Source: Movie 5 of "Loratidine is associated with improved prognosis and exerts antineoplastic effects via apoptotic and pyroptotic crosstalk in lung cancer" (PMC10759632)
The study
The authors examine whether loratadine, a common antihistamine, affects lung cancer, using patient records, cultured human lung cancer cell lines, mouse tumour models and RNA sequencing.

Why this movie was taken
It is one of six live-imaging movies of scratch wound assays, used as a functional test of cell migration and cell state. The text assigns two movies each to A549, PC9 and HCC827 cells; by file order this should be HCC827 (human lung adenocarcinoma), but the file caption does not confirm it. Each pair is probably one control and one loratadine-treated culture; which this is, and the dose, are not stated. Single panel, greyscale transmitted light, no fluorescent marker. A cell-free gap separates two cell sheets, left and right. The printed clock runs from 0:00:00 to 20:00:16, read as about 20 h; about 22 distinct frames suggest roughly one per hour. Scale bar 1000 µm.

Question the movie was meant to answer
How do the cells at the edges of the scratch, and the gap between them, behave over time, and what is the state of the cells?

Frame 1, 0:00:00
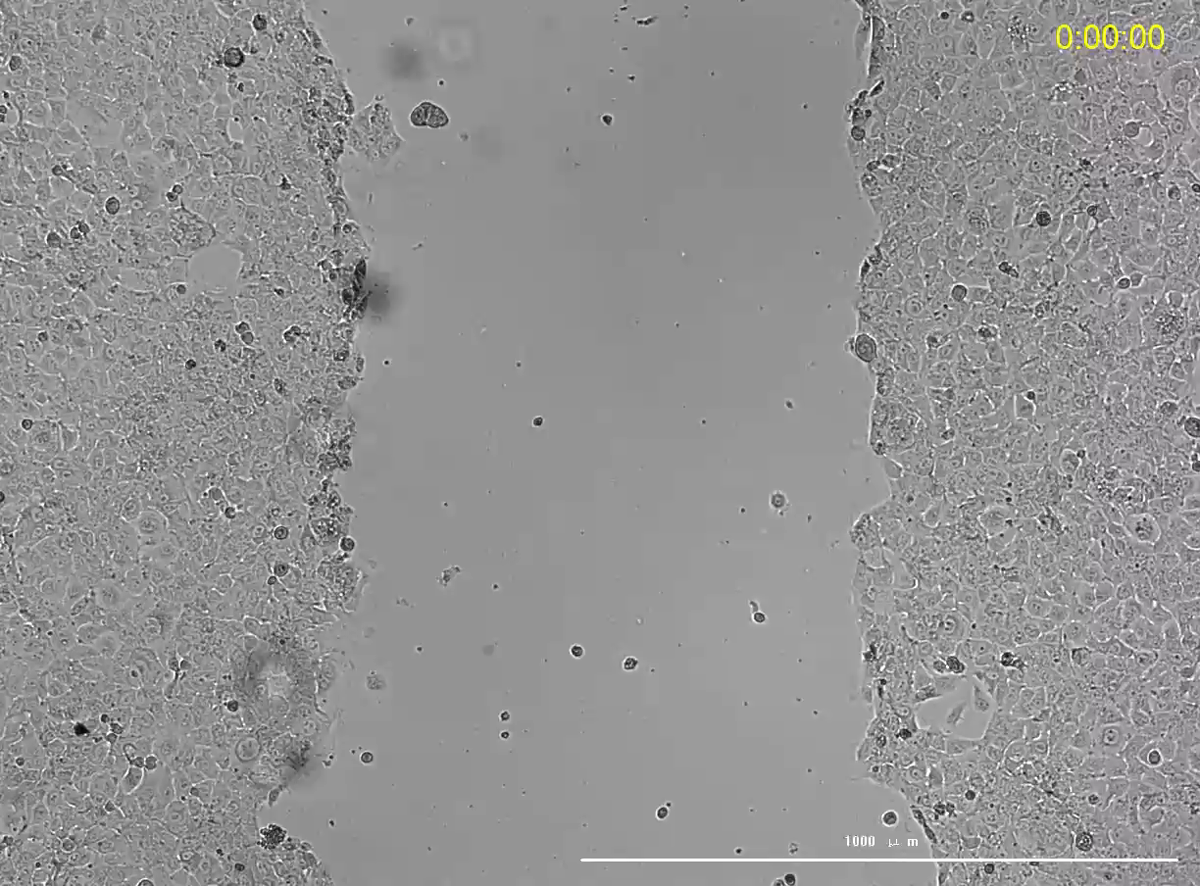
Two confluent sheets of human lung adenocarcinoma cells (probably HCC827) face each other across a fresh scratch about 850 µm wide. The cells form a cobblestone epithelium, flattened and held to their neighbours by junctions. In epithelial sheets generally, losing neighbours on one side frees the margin cells to polarise: Rac and Arp2/3-driven actin pushes lamellipodia into the space, integrins grip the substrate, and junctions pull follower cells along. EGFR signalling, which is mutationally active in HCC827, commonly feeds this motility. The assay therefore tests whether the cells can crawl, stay cohesive and stay alive, possibly under loratadine; this culture's treatment is unknown.

At this moment the sheets are wounded but not yet migrating. Both margins are ragged and mostly lack broad lamellipodia, and the left one carries crumpled, granular cells, probably torn or folded back by the scratching tool. Behind them, most cells are spread, with visible nuclei and tight contacts, so the sheets look largely viable. Scattered round, dark cells lie on the sheets and in the gap; they could be dying, detached or, for some on the sheets, mitotic, and one frame cannot separate these. Small holes within both sheets offer additional free edges to watch.

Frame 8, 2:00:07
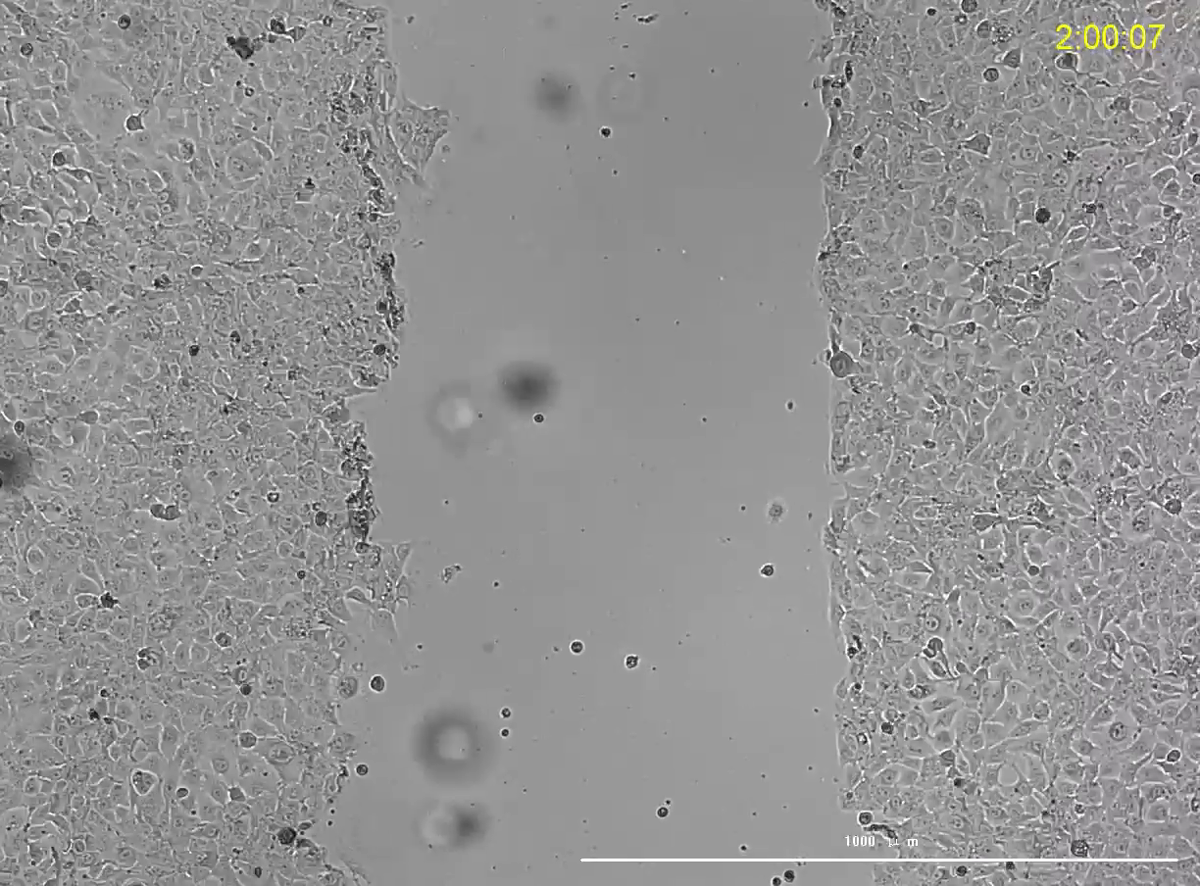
The sheets have begun collective migration, and both margins advance at similar speed. The gap narrows by roughly 120 to 140 µm in two hours, about 30 µm/h per side, while cells and debris stuck in the gap stay put, so this is real movement across the substrate. Two hours is too short for division to account for it; crawling and cell spreading are the likely drivers, probably powered by actin protrusion and integrin traction, though lamellipodia are barely resolved here.

The advance is cohesive. The left margin carries its crumpled, granular cells forward, so these are being pushed or towed by healthy cells around or behind them, and the right margin straightens as bays fill. Neighbouring cells have also closed the small holes in both sheets.

Near the left margin, a compact rounded clump appears to flatten within an hour and join an angular, pointed patch of cells, so at least those rounded cells were viable. Other rounded cells in the gap have not spread.

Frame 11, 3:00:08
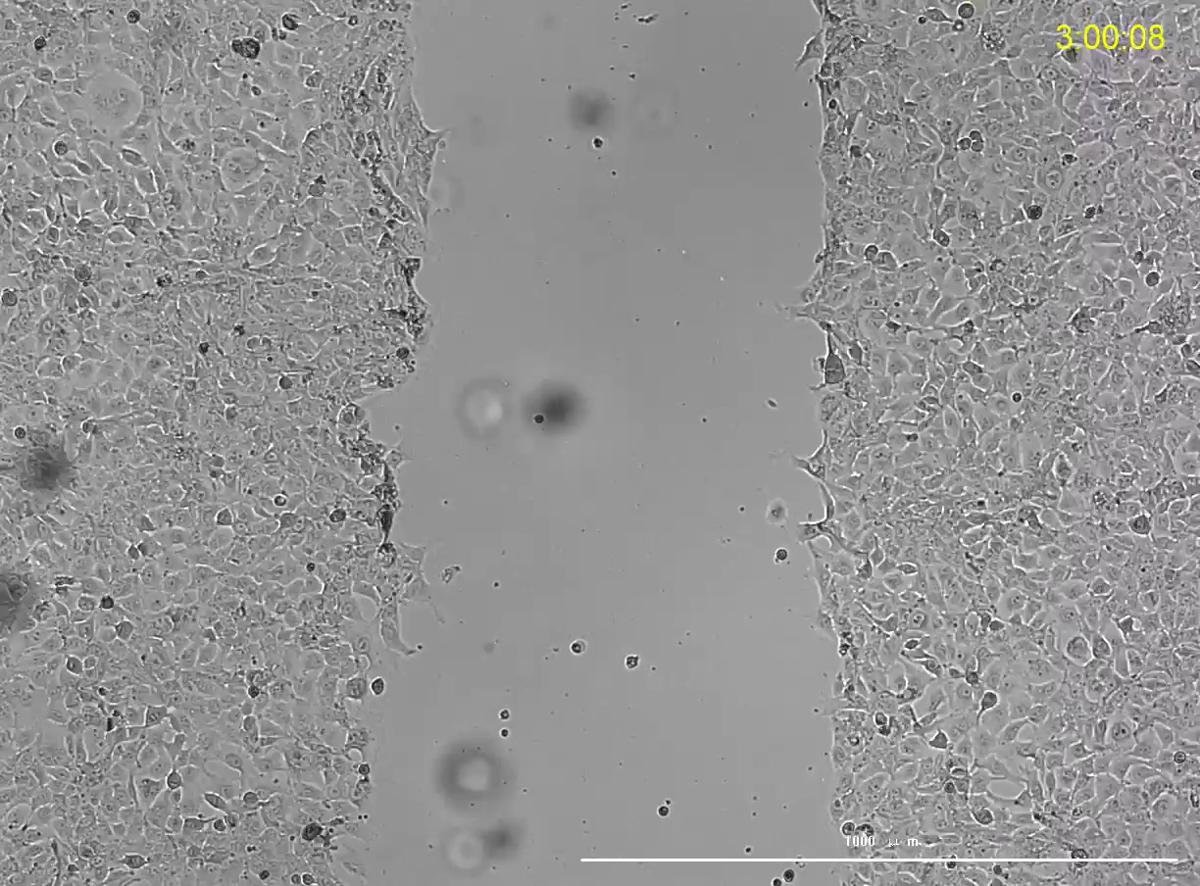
The two margins now migrate in different ways. The left sheet advances on a broad front, about 30 to 40 µm in the hour. Its angular patch near the top hardly moves forward while neighbouring cells catch up beside it. Along this stretch flat cells now lie ahead of part of the crumpled, granular band, which supports healthy cells driving the advance. Farther down, the band is drawn into a thin strand along the edge, consistent with tension between neighbours.

The right sheet's main edge gains little, so the similar speeds noted earlier no longer hold. Instead, single cells or small groups send pointed extensions up to about 50 µm into the gap while still attached behind. They resemble leader cells, which in other epithelia combine Rac-driven protrusion with RhoA-regulated contractility. A rounded cell at this margin has become angular, so it was probably alive. Most rounded cells in the gap remain unspread, and a few shift position, suggesting weak attachment.

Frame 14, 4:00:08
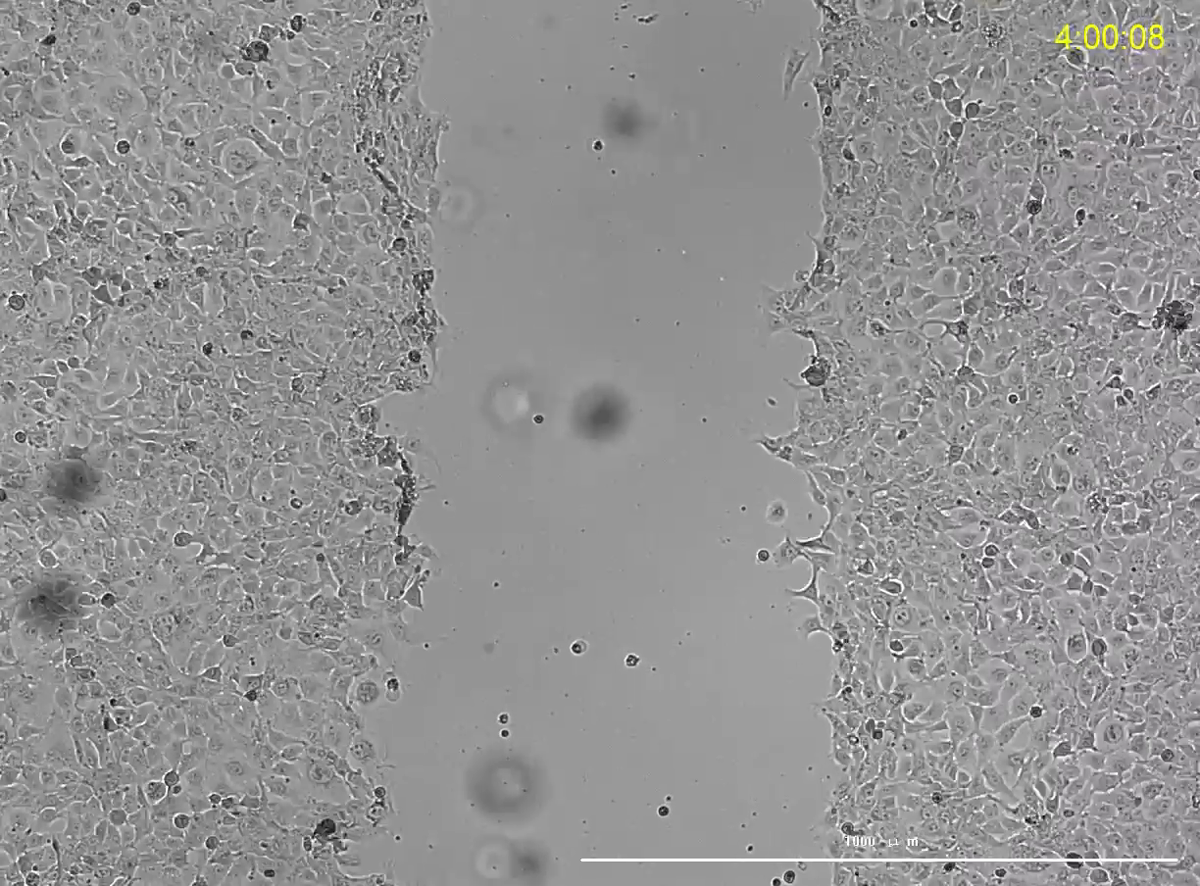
The right sheet's leader-like projections have turned into multicellular protrusions. In its middle stretch, three or four pointed groups reach roughly 30 to 65 µm farther into the gap while the straight edge between them and the upper margin barely moves. They stay joined to the sheet behind, consistent with leaders gripping the substrate and pulling followers through junctions. Near the top, one pointed cell that was attached at 3 h now lies free as an elongated single cell, so cohesion can fail when a leader outpaces its neighbours. The rounded cell that became angular earlier looks round again, so that spreading was not stable.

The left sheet still advances as a broad front, about 20 to 30 µm along much of its length. Its tapered lower projection has retracted while the edge around it moves on, and a notch beside granular cells persists, so those cells may impede local advance. Within the right sheet, a granular cluster has become dark and compact, possibly dying.

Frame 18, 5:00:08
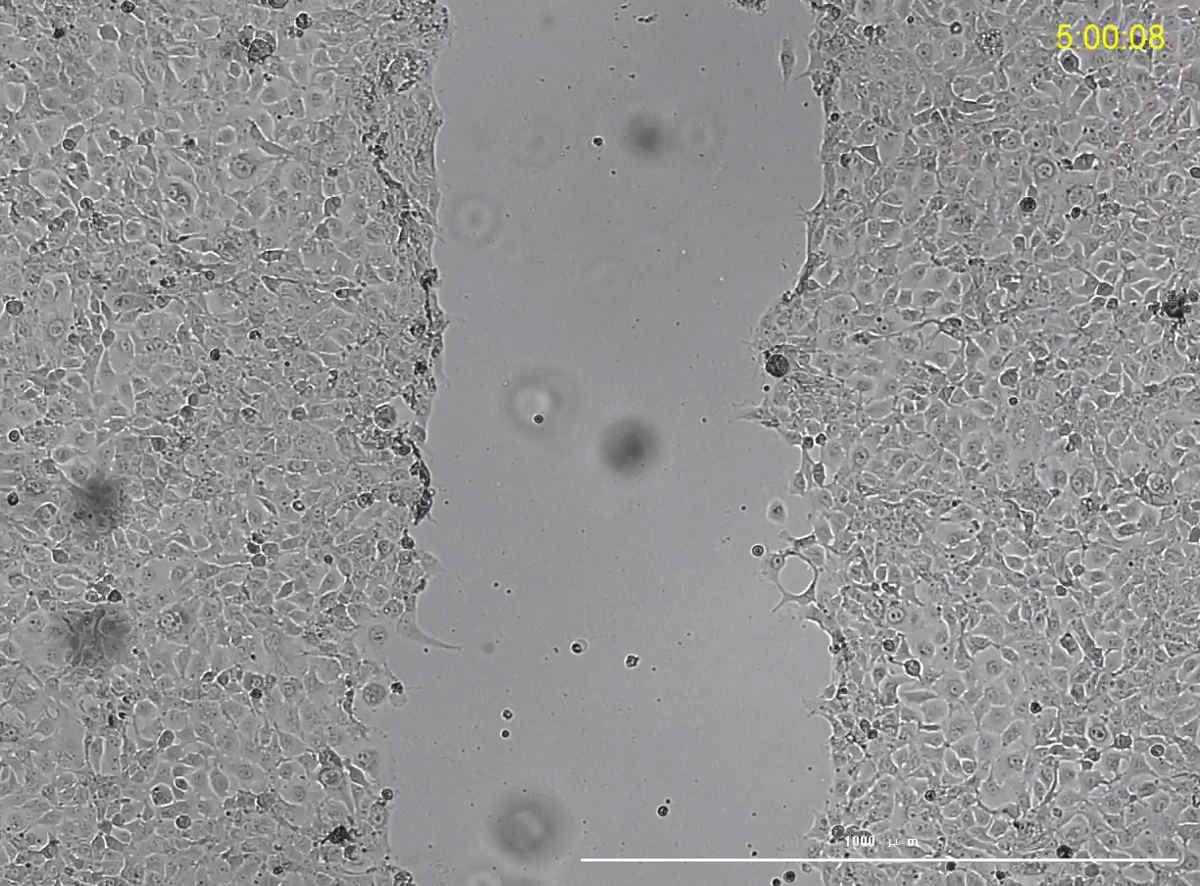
The sheets are filling in their irregular edges by moving cells cooperatively. On the right, the separate pointed groups in the upper-middle stretch have merged into one broad lobe, and the edge above it has become a smooth concave arc. That shape suggests margin cells under shared tension, perhaps from an actomyosin cable, though actin is not visible. A dark rounded cell here travels about 60 µm with the lobe, so it is probably carried by its neighbours. Below, two protrusions have joined at their tips around a cell-free oval, showing that cells can reconnect across open substrate.

On the left, cells advance through and across the notch, leaving only a small apparent pocket. The adjacent granular cells therefore delayed advance there only temporarily, if at all. Farther down, a margin cell extends a slender process roughly 70 µm ahead, while much of the remaining front gains little. The detached cell stays elongated but barely migrates, so separation has not made it faster.

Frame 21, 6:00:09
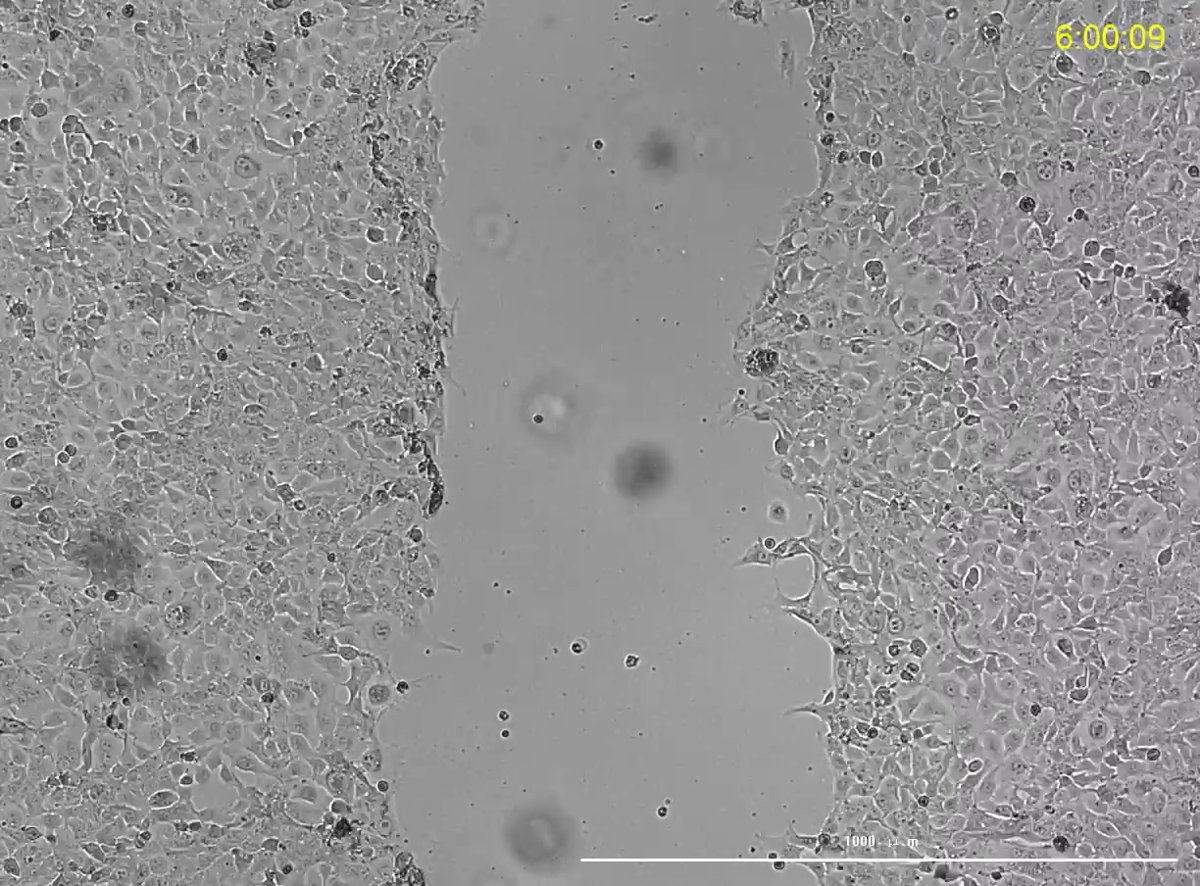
The right sheet returns to protrusive, leader-like advance. Several pointed cells now break the smooth arc above the lobe, and the edge there advances roughly 40 to 60 µm. If a contractile cable had shaped that arc, it did not stop these cells protruding, probably through renewed Rac-driven actin assembly. The lobe gains about 40 µm. The dark rounded cell it carries has broken up into a granular, blebbed cluster, so that cell is probably dying while living neighbours move it along.

The cellular ring seen earlier has opened: its upper arm reaches about 40 µm farther into the gap, while the lower tip is now separate. That reconnection was therefore temporary, and pulling by the upper leader may have exceeded the contact's strength.

On the left, the slender process has faded along its length, but its tip stays where it was, so it has thinned rather than withdrawn and probably still grips the substrate. The sheet gains most near the top and little elsewhere. The detached cell still barely migrates. Deep inside each sheet a touching pair of small rounded cells has appeared, on the right where one rounded cell lay an hour before. These are probably newly divided daughters, so cells keep proliferating while the sheets migrate.

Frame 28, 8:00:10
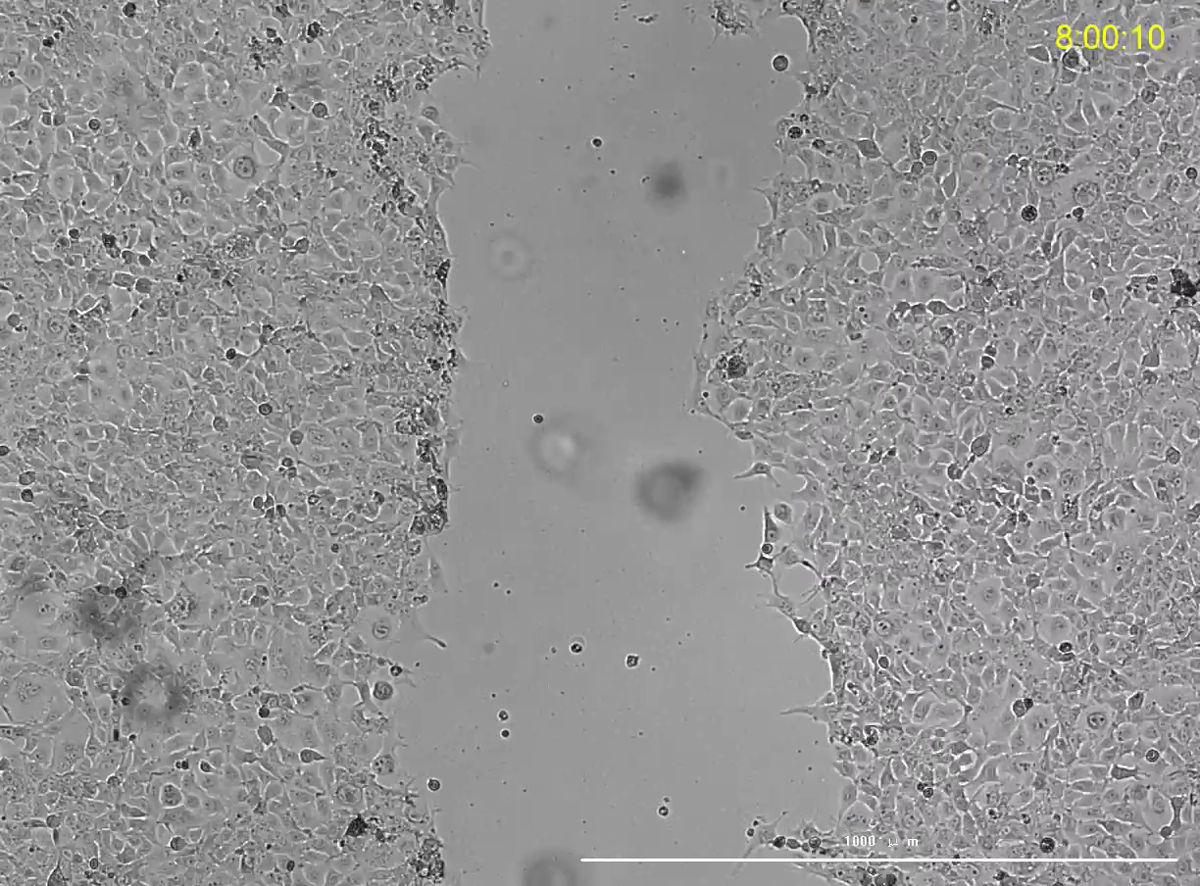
The right sheet keeps closing the gap faster than the left, mainly along its upper half. Its former arc advances about 60 to 80 µm in two hours and the lobe about 70 µm, both with followers close behind, so protrusion has become bulk sheet movement. Lower down the edge gains little and its spike stays almost stationary, showing that a protrusion need not recruit followers.

Beneath the lobe, the upper arm shortens by roughly 20 µm as its cells align along the edge and appear to rejoin the lower arm. These contacts seem to be repeatedly made and broken, probably under changing tension.

The detached elongated cell shortens by 7 h and is a smooth sphere at 8 h. It could be entering mitosis, losing adhesion or dying.

The left sheet gains only about 10 to 30 µm. Its slender process broadens into a flat, tapered extension at 7 h and narrows again by 8 h, with its tip now about 25 µm nearer the sheet. The cell therefore changes shape around one long-lived protrusion, which is beginning to shorten.

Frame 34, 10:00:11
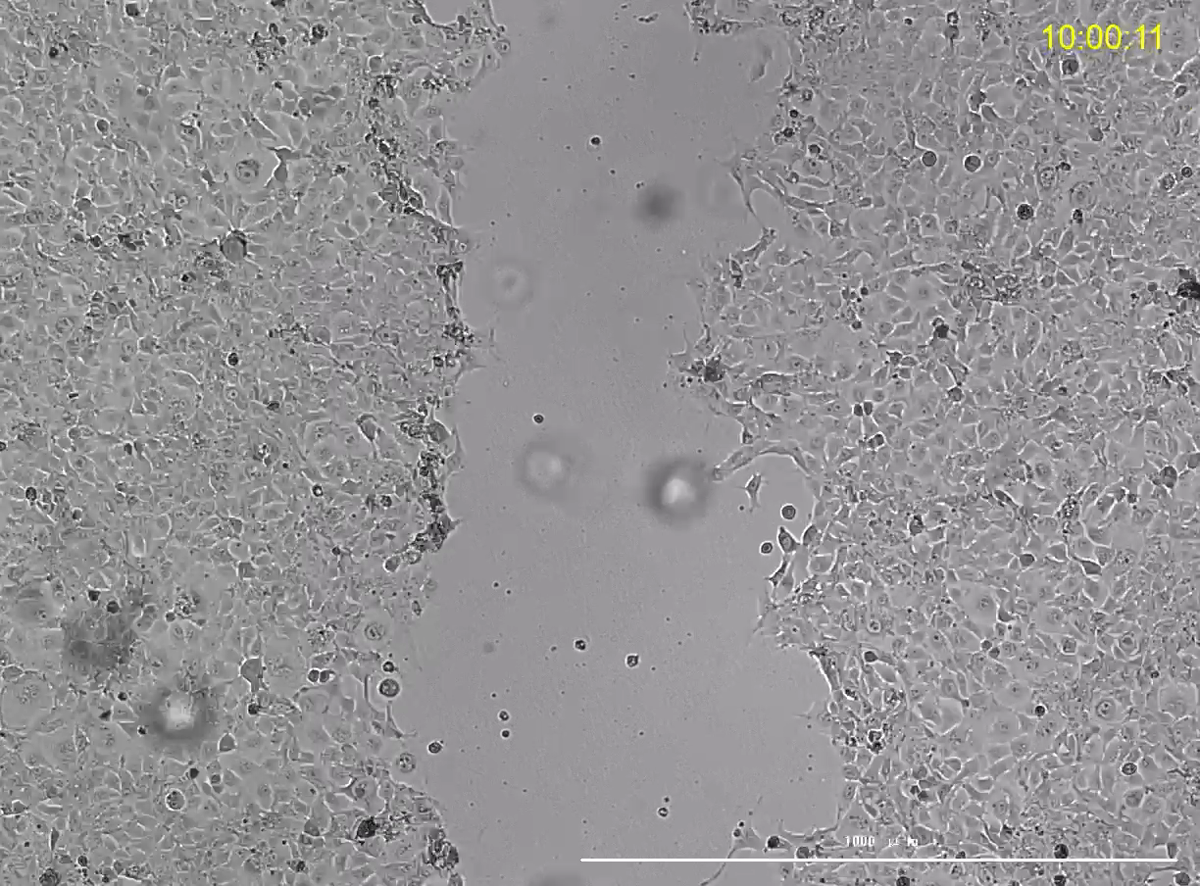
The right sheet keeps leading, but pulling by its leaders is now reshaping the edge as well as moving it. The lobe's tip and granular cluster gain roughly 20 to 35 µm while its underside recedes, and below it cells stretch into a curved, pointed arm. The lower bridge has come apart, leaving one angular cell free, which suggests that traction exceeded local junction strength. Two rounded cells sit in the opening. One was flat with a visible nucleus at 9 h, so it has just rounded up, probably for mitosis; the other was already small and round and may be dead. Farther down, the sheet has filled part of its ragged edge, and the spike that recruited no followers has mostly retracted.

The rounded, detached cell becomes two touching cells at 9 h, and a pale, flattened cell lies there by 10 h. Rounding, pairing and respreading fit division, so this cell probably divided without contact with the sheet and at least one daughter respread.

The left sheet advances only about 10 to 30 µm along most of its edge, with a new spiky protrusion midway. Its slender process has faded to a trace, so that anchorage did not last. Most gap cells remain round and unspread.

